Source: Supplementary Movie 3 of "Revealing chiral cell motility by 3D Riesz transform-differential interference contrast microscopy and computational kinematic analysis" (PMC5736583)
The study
The authors develop a label-free way to film fine, light-sensitive cell structures in 3D, and computational tools to measure their shape and movement. They apply these to nerve cells and to the amoeba Dictyostelium.

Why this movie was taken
It shows one growth cone (the tip of a growing neurite; cell #2) of an untreated embryonic day 15 mouse hippocampal neuron cultured in a 3D collagen gel. There is no fluorescent marker: differential interference contrast (DIC) stacks were converted by a Riesz transform (RT-DIC) so that objects appear bright on black, then deconvolved, smoothed and 3D rendered. The growth cone grows upward towards the objective; needle-like filopodia extend from a body lying beneath the imaged volume. Collagen fibres can also appear bright. Left: top view. Right: backside view of the same volume. Imaged volume about 16.5 × 16.5 × 10 µm; one stack per second; printed clock 0 to 5 min 14 s; played at 30×. Scale bars 2 µm. The paper does not explain the 'Time' colour bar.

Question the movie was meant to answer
What do the growth cone's filopodia look like in 3D, and how, if at all, do their shape and position change over time?

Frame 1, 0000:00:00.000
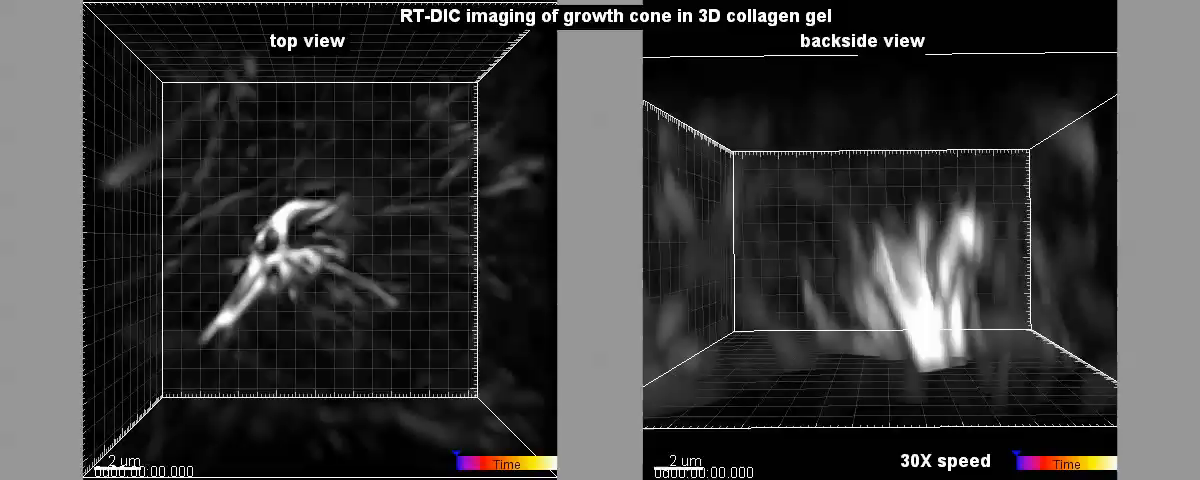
The system is a growth cone, the motile tip with which an embryonic hippocampal neuron explores its surroundings, here climbing through a collagen gel. Its body lies beneath the imaged volume, so what we see are mainly its filopodia. From other work, each filopodium is a membrane finger around a fascin-bundled core of parallel actin filaments. Formins and Ena/VASP proteins promote assembly at the tip, while myosin II and membrane tension help drive actin rearward. The balance sets extension or retraction, and adhesion to the matrix can couple that flow to traction. Filopodia can also bend or sweep: in other cells the actin core twists and the tip circles its anchored base (PMC8960877), and in cultured hippocampal neurons searching filopodia bend where a flexible, cofilin-rich base meets the stiffer fascin bundle (PMC9068697). This untreated cell shows their spontaneous behaviour, without a label.

At time zero the growth cone already carries a spread array: at least half a dozen filopodia diverge from a common base at the bottom of the volume and rise well into it, at different heights. From above, one is long and straight, another thin, and one thicker process is strongly curved. In side view the long one is not straight: its upper part is offset and knobbed, so it is bent in the vertical plane, or two filopodia lie together there. Axial blur exaggerates vertical thickness. The fainter surrounding rods are probably collagen fibres. A single frame cannot show which filopodia are growing, retracting or sweeping.

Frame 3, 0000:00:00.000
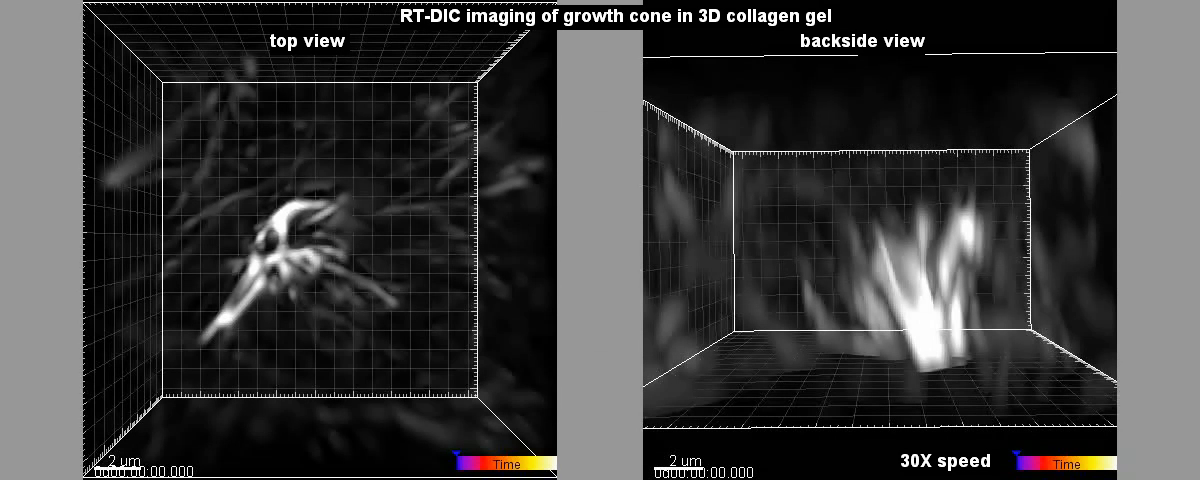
The growth cone has had no time to act: the printed clock still reads zero, so this is the same moment of the neuron's life shown again. Every filopodium keeps its length, direction and curvature, including the long straight one, the thin one and the strongly bent process, and the surrounding probable collagen fibres are also in place.

This match should not be read as stable or stalled filopodia. Actin assembly at the tips and rearward flow may well be under way in this untreated cell, but they can only show up once the clock advances. The slight differences in the faint background come from the video rendering, not from fibres being pulled. The array therefore serves as the baseline against which any growth, retraction or sweeping can be judged.

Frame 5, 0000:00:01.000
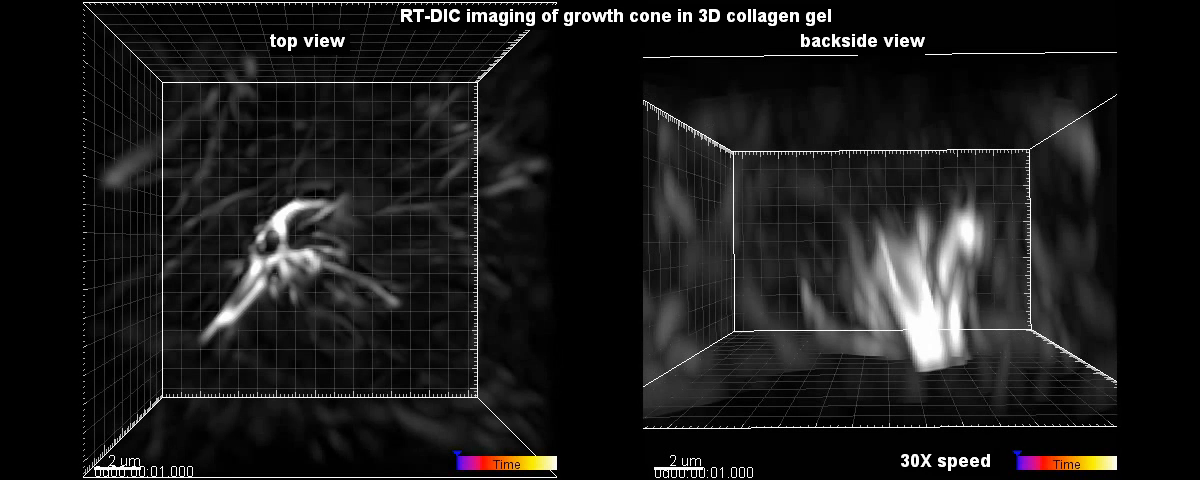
The growth cone has now had one second to act, and its filopodia hold their arrangement. The long straight filopodium, the thin one on the opposite side and the strongly curved process keep their tip positions and bends, and in side view the array still rises to the same heights from its shared base. Small differences in brightness and outline among the crowded filopodia near the base are too slight to call movement.

This does not mean the actin is idle. In other growth cones, filopodial tips commonly advance or withdraw at roughly 0.1 µm per second or less, so one second of assembly or rearward flow would shift a tip by about the limit of what can be resolved here. The frame does rule out a fast, large sweep or abrupt collapse of the visible filopodia during this second. The probable collagen fibres nearby also stay put, giving no sign of a pull on the gel.

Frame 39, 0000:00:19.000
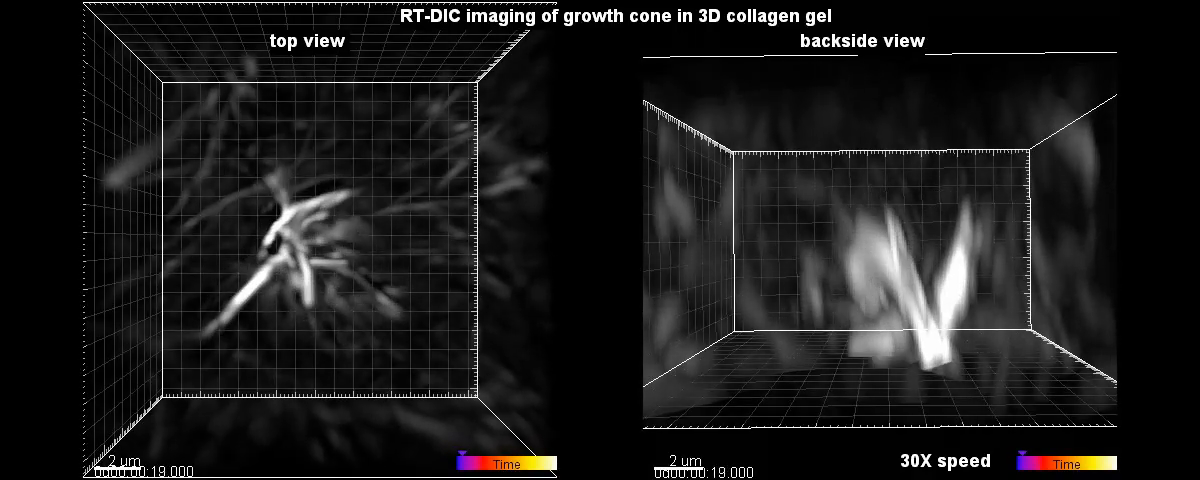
The growth cone is now clearly rearranging its filopodia while the surrounding probable collagen fibres hold still, so the whole array is not simply drifting. The long filopodium straightens in the vertical plane: its offset, knobbed upper part and lower shaft become one tapered needle in side view over roughly the first 14 s, while from above it keeps its line and reach. Its tip stays near its earlier place and height, so this is mainly a change of shape, not extension. Rearward actin flow against an anchored tip could pull a slack shaft taut; two overlapping filopodia realigning would look similar.

The process that is strongly curved from above keeps most of its curve, and a short process appears beside it, pointing away from the base. Filopodia in the crowded group regroup: a thick one becomes distinct between the long and thin filopodia. Either newcomer could have grown or swung into view. The thin filopodium fades without clearly shortening. Such independent behaviour suggests local control of each shaft, probably through actin turnover and forces at its root.

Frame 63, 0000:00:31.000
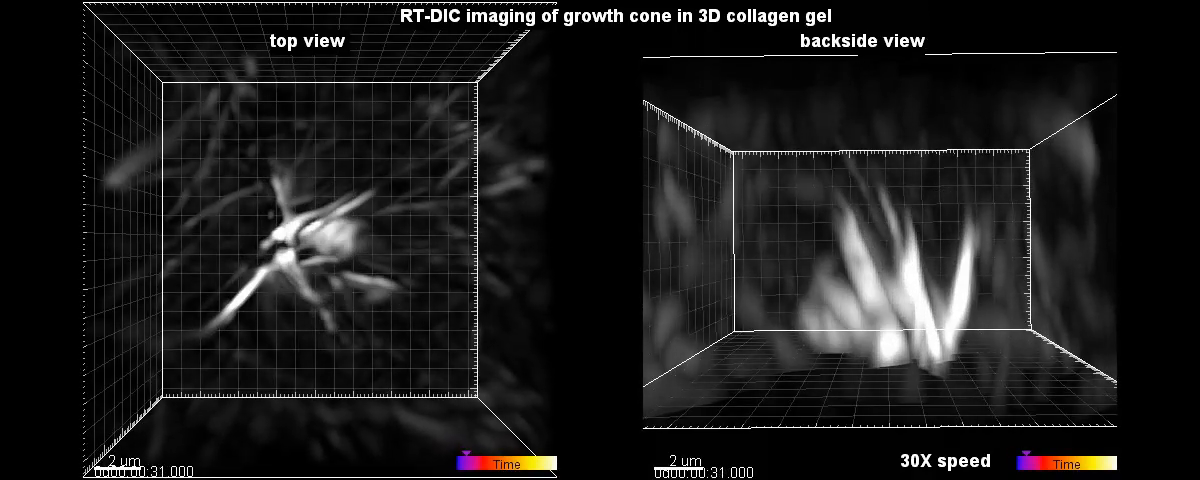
The growth cone is now extending and redirecting its filopodia on the side opposite the long straight one, which keeps its direction and approximate reach. In side view, a hazy cluster resolves by about 23 s into distinct tapered shafts, and the central filopodium's tip rises by perhaps 1 µm. A thinner, taller shaft emerges beyond it around 23 to 25 s. Faster actin assembly at the tips than rearward flow would lengthen them, though a filopodium could also swing into view.

The thick filopodium that had become distinct earlier loses its shape by about 26 s; a slimmer process then points nearby in a more outward direction. It may have swung, or retracted while a neighbour replaced it. The thin filopodium brightens again, so its earlier fading was not lasting withdrawal.

From about 23 s a broad patch fills the space between diverging filopodia, and low lobes thicken near the base. This could be a branched-actin veil or the growth cone body rising, but crowded, blurred filopodia could look similar.

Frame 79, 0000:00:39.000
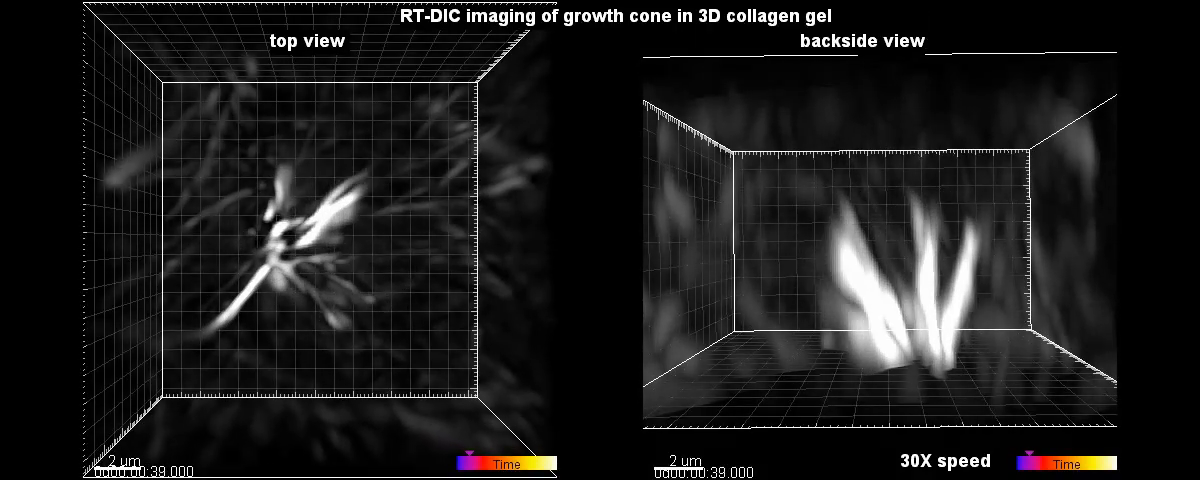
The growth cone is folding its broad patch into a thick, rod-like process, probably by drawing neighbouring filopodia or a membrane veil together. The low lobes beside the base shrink towards the nearest shaft from about 34 s, and that shaft becomes much thicker and stronger in contrast by 36 to 38 s. From above, the patch gives way to a stout process that looks split lengthwise at 39 s, as if two shafts lay side by side. Membrane tension and actin cross-linking could zip them together; the stronger signal reports refractive contrast, not actin amount. Losing the patch within seconds argues against my earlier suggestion that the growth cone body was rising.

The taller, thin shaft fades, through withdrawal or reorientation. Near the central filopodium, a neighbouring shaft closes the gap until the two nearly overlap. On the other flank, the outward process loses reach while a neighbour swings slightly outward. The long straight filopodium barely changes, so remodelling remains local.

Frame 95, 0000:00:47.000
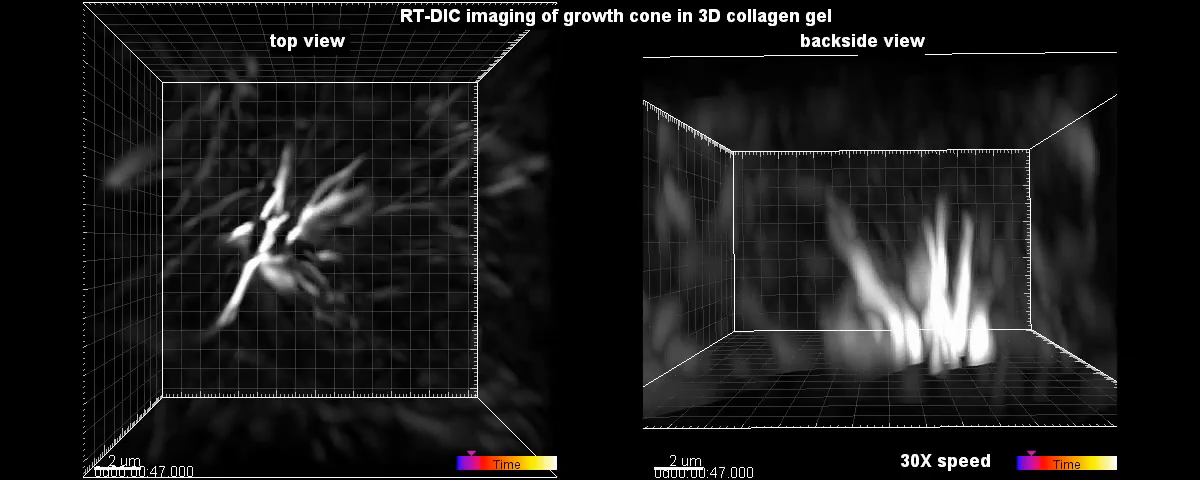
The growth cone is opening up the thick process it had just gathered and raising new structure around its base. The stout shaft loses bulk and contrast from about 42 s, while a short root-level process separates beside it; by 47 s its outer part has divided into slender strands. The zipping I proposed was therefore brief, if it happened, as weak actin cross-linking or mere overlap would allow.

On the opposite flank, a stub appears beside the long straight filopodium by 42 s, then thickens. It stands a few micrometres high almost at once, so swinging in or being pushed up from the hidden body fits better than tip assembly alone. The central filopodium lengthens in top view, and by 47 s its top is two tips.

The long straight filopodium finally moves, turning steeper with a slight bend, while nearby probable collagen stays put. Haze returns beside the base as the outward shafts blur, so I dismissed a rising body or veil too firmly.

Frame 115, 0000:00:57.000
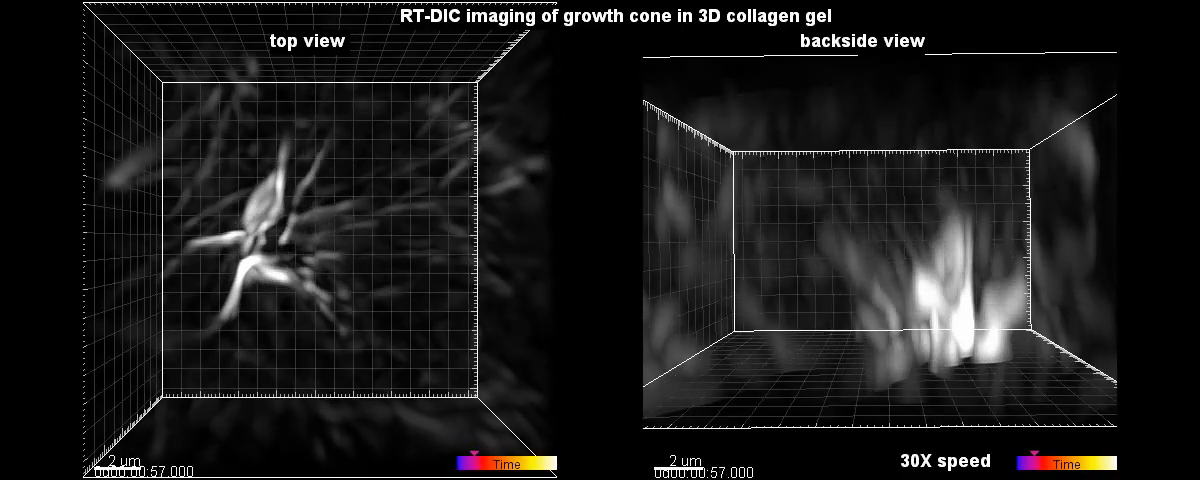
The growth cone is now turning its new stub into a proper filopodium while the stout process on the opposite side breaks up. From above the stub reaches outward by about 2 µm, and in side view a hazy lobe appears above it by 50 s and leans outward by 57 s. At roughly 0.2 µm per second, this is brisk for tip assembly alone, so outward tilting or pushing from the root may contribute.

The stout process fades as its strands separate, and one thin strand swings steadily toward the central filopodium, its tip moving by perhaps 2 µm. That sideways path fits pivoting at the root better than regrowth. The other strands may have withdrawn or simply dropped in contrast.

The central filopodium broadens into a leaf with bright edges and a dimmer interior. Two shafts bowing apart, perhaps with membrane between them, could explain this. The long straight filopodium keeps its reach, so extension and dispersal remain local.

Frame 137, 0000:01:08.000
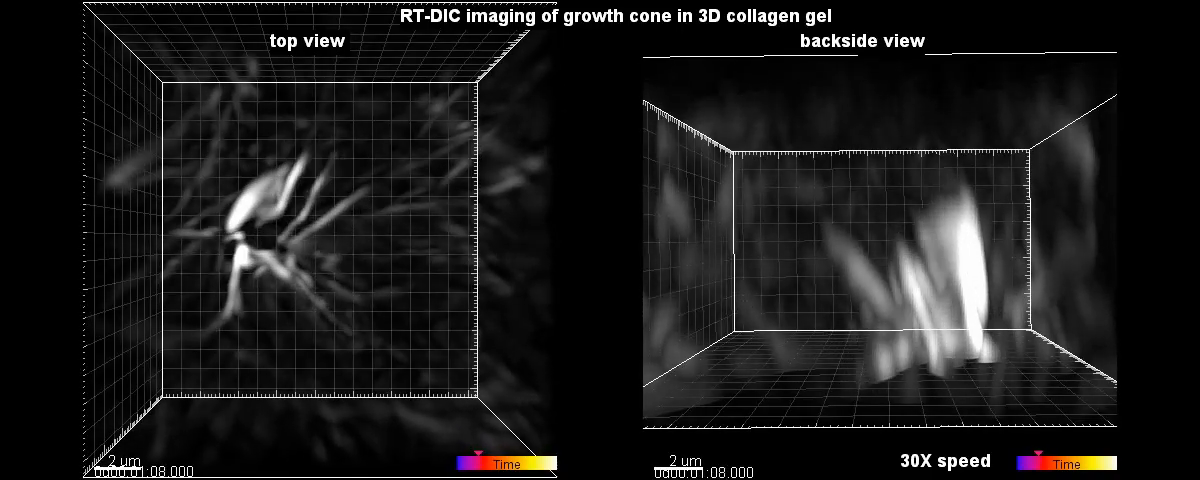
The growth cone is raising its leaf-like central structure into a tall blade while the filopodium it had just pushed out thins and dims. From about 62 s one edge becomes a thick, high-contrast shaft; by 68 s the blade stands perhaps 1 µm taller, and its tip has swung toward the neighbouring thin strand. The dimmer sheet beside that edge persists in both views, favouring a membrane veil between actin bundles, though blurred shafts could mimic one.

The outward filopodium stays stout until about 62 s, then fades strongly in side view. From above it is still there at 68 s as a thin, fainter outer segment with a gap near its root. That pattern fits a shaft that is thinning, tilting or bending at its root better than full withdrawal. Losing contrast is therefore not the same as being taken back.

Beyond the blade, a straight, slanted shaft becomes distinct from about 62 s, abrupt enough to suggest swinging or realignment rather than growth alone. Nearby probable collagen stays put, so the growth cone shows no visible matrix pulling.

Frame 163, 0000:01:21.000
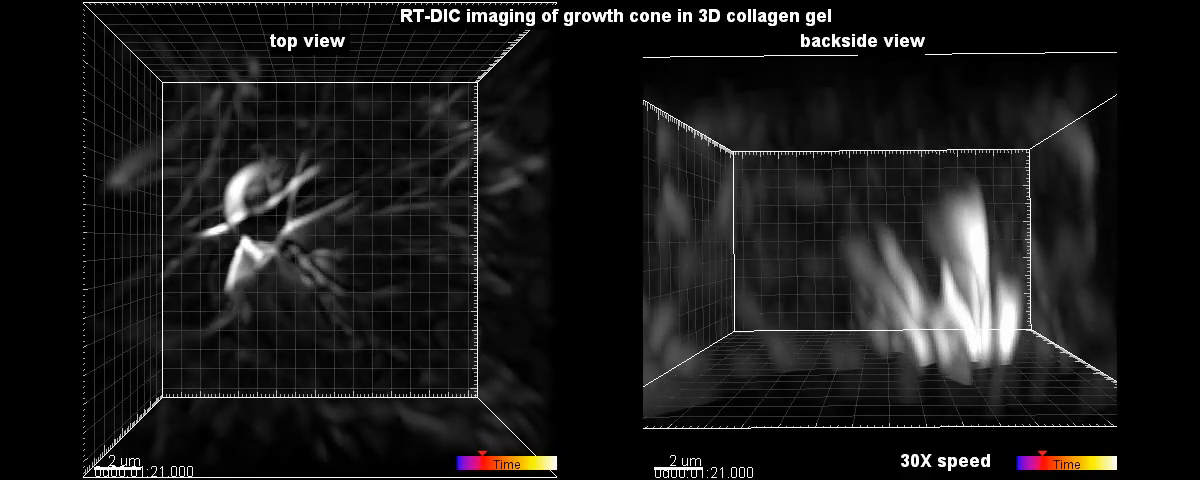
The growth cone is now curling its blade and strengthening another process on the blade's outer flank. From above, the leaf closes into a hook by about 78 s, while its inner edge separates and turns outward toward the neighbouring strands. In side view the blade's peak stays near the same height, but its dim sheet shrinks and a shorter shaft splits from the main one low down from about 72 s. This is reshaping without much elongation. Unequal rearward actin flow or a membrane veil buckling between bundles could curl the blade; one bending filopodium peeling from another is equally possible.

The outer process becomes thick and high in contrast by 78 s. From above, the faint segment of the earlier outward filopodium leads into it, so it is probably the same filopodium, now shorter and thicker, rather than a new one.

The long filopodium, which has pivoted well away from its first direction, loses perhaps 1 µm of reach as its root opens into a wedge, probably by retraction or tilting.

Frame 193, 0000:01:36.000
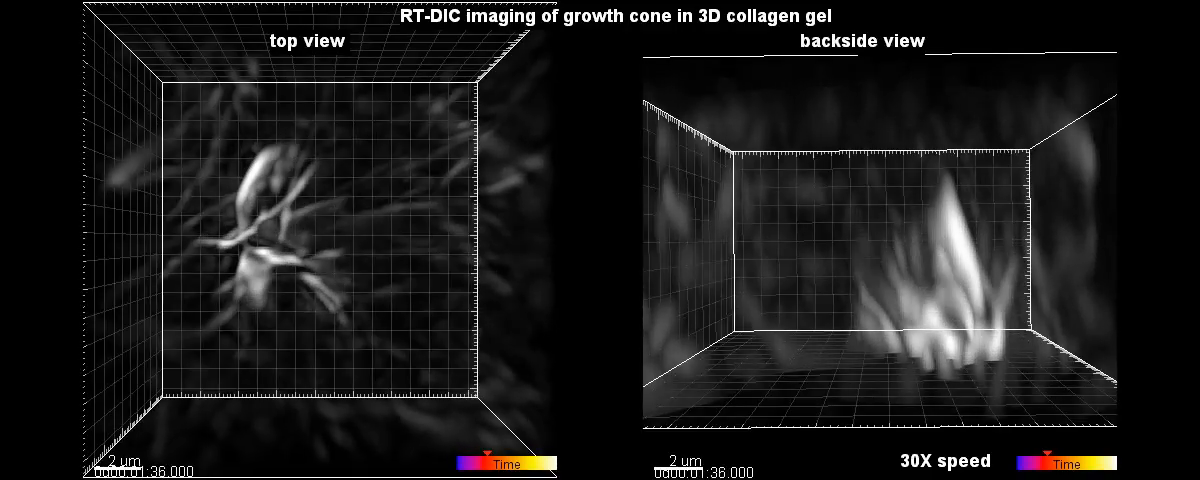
The growth cone is unrolling its curled blade into a tapered spire and filling the space around its base with short processes. From above, the hook reopens into an elongated leaf by about 91 s, so the curl was reversible. In side view, the dim sheet narrows while the peak leans steadily toward the other filopodia by roughly 1 µm. The shaft that had split from the blade rises and then draws back against it by 94 to 96 s. Membrane tension relaxing a buckled veil, or bundles pivoting and re-aligning, would explain reshaping with little gain in height.

The outer process stays stout until about 91 s, then slims into a taller, outward-leaning fork, perhaps two filopodia that had overlapped. Across the base, the wedge fills into a broad patch and low lobes multiply as taller shafts farther from the blade fade. New protrusions, a spreading veil or the hidden body rising could each do this; the upward growth makes the last plausible but unproven.

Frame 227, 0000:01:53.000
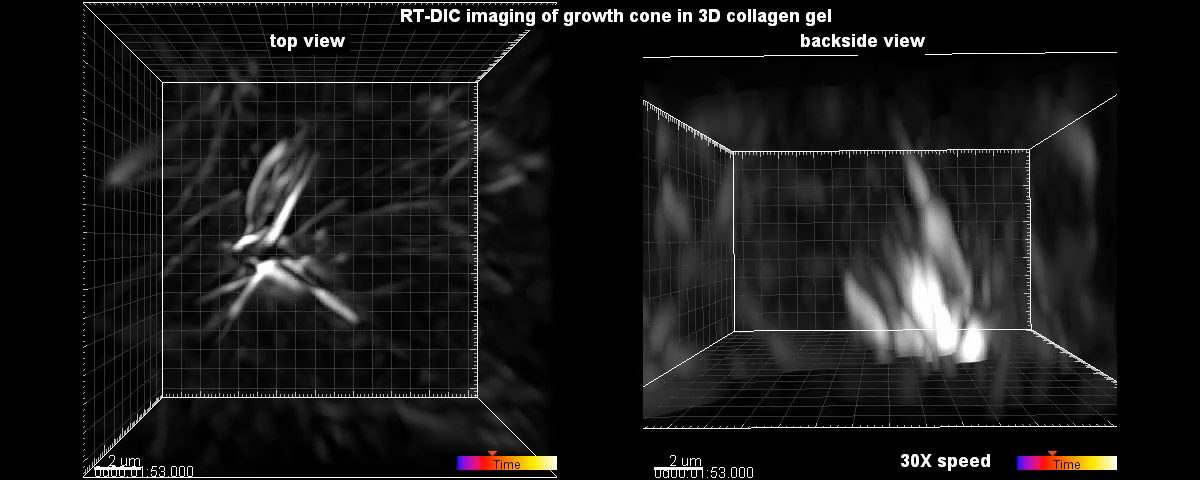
The growth cone is thinning its spire while gathering new bulk at the root. The blade's dim flank fades from about 103 s as its peak draws out into a fine needle, leaning further over the other filopodia. Its apparent tip gains roughly 2 µm, in one step near 105 s and another after about 110 s. Such steps are fast for actin assembly, so a slender filopodium straightening, or aligning with a faint fibre, may contribute. From above, the leaf separates into strands and its inner edge becomes a thick, straight shaft by 108 s, which fits a veil draining or folding between bundles.

The patch across the base breaks into diverging processes. The strands pointing away from the blade straighten into one stout rod with little extra reach, suggesting bundling or alignment. Low masses then strengthen and rise only a few micrometres, favouring new protrusions over the whole body rising, although partial emergence remains possible. The outer fork fades, so it too was short-lived.

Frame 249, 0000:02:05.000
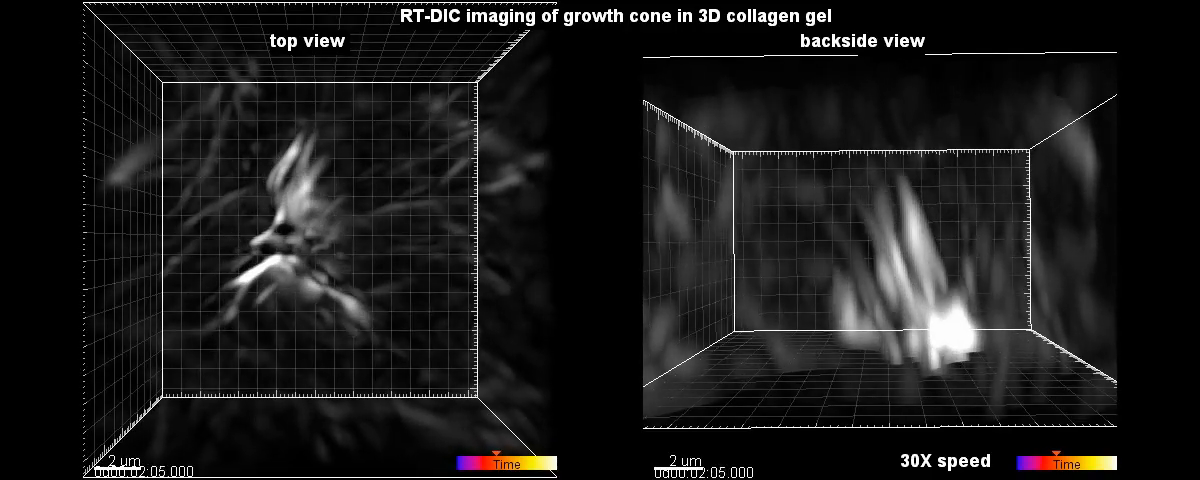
The growth cone is splitting its spire into several slender filopodia while drawing its low masses into one compact mound. The fine needle is gone within about 2 s, so its late gain in reach was probably not lasting growth; straightening, alignment with a faint fibre or a passing overlap fits better. The blade then divides lengthwise, and by 125 s two or three narrow, nearly parallel shafts stand where it was. They gain little height, which suggests actin bundles separating as a veil between them thins, or overlapped filopodia sliding apart.

At the root, two lobes merge between about 118 and 122 s, then the mound thickens without rising far. From above, the thick inner shaft dissolves into a diffuse patch and the roots on the opposite side join into an arch, while the stout rod frays at its end. Converging filopodial roots, a new veil or the top of the hidden body could form this mound; its persistence makes partial emergence more plausible, but not certain.

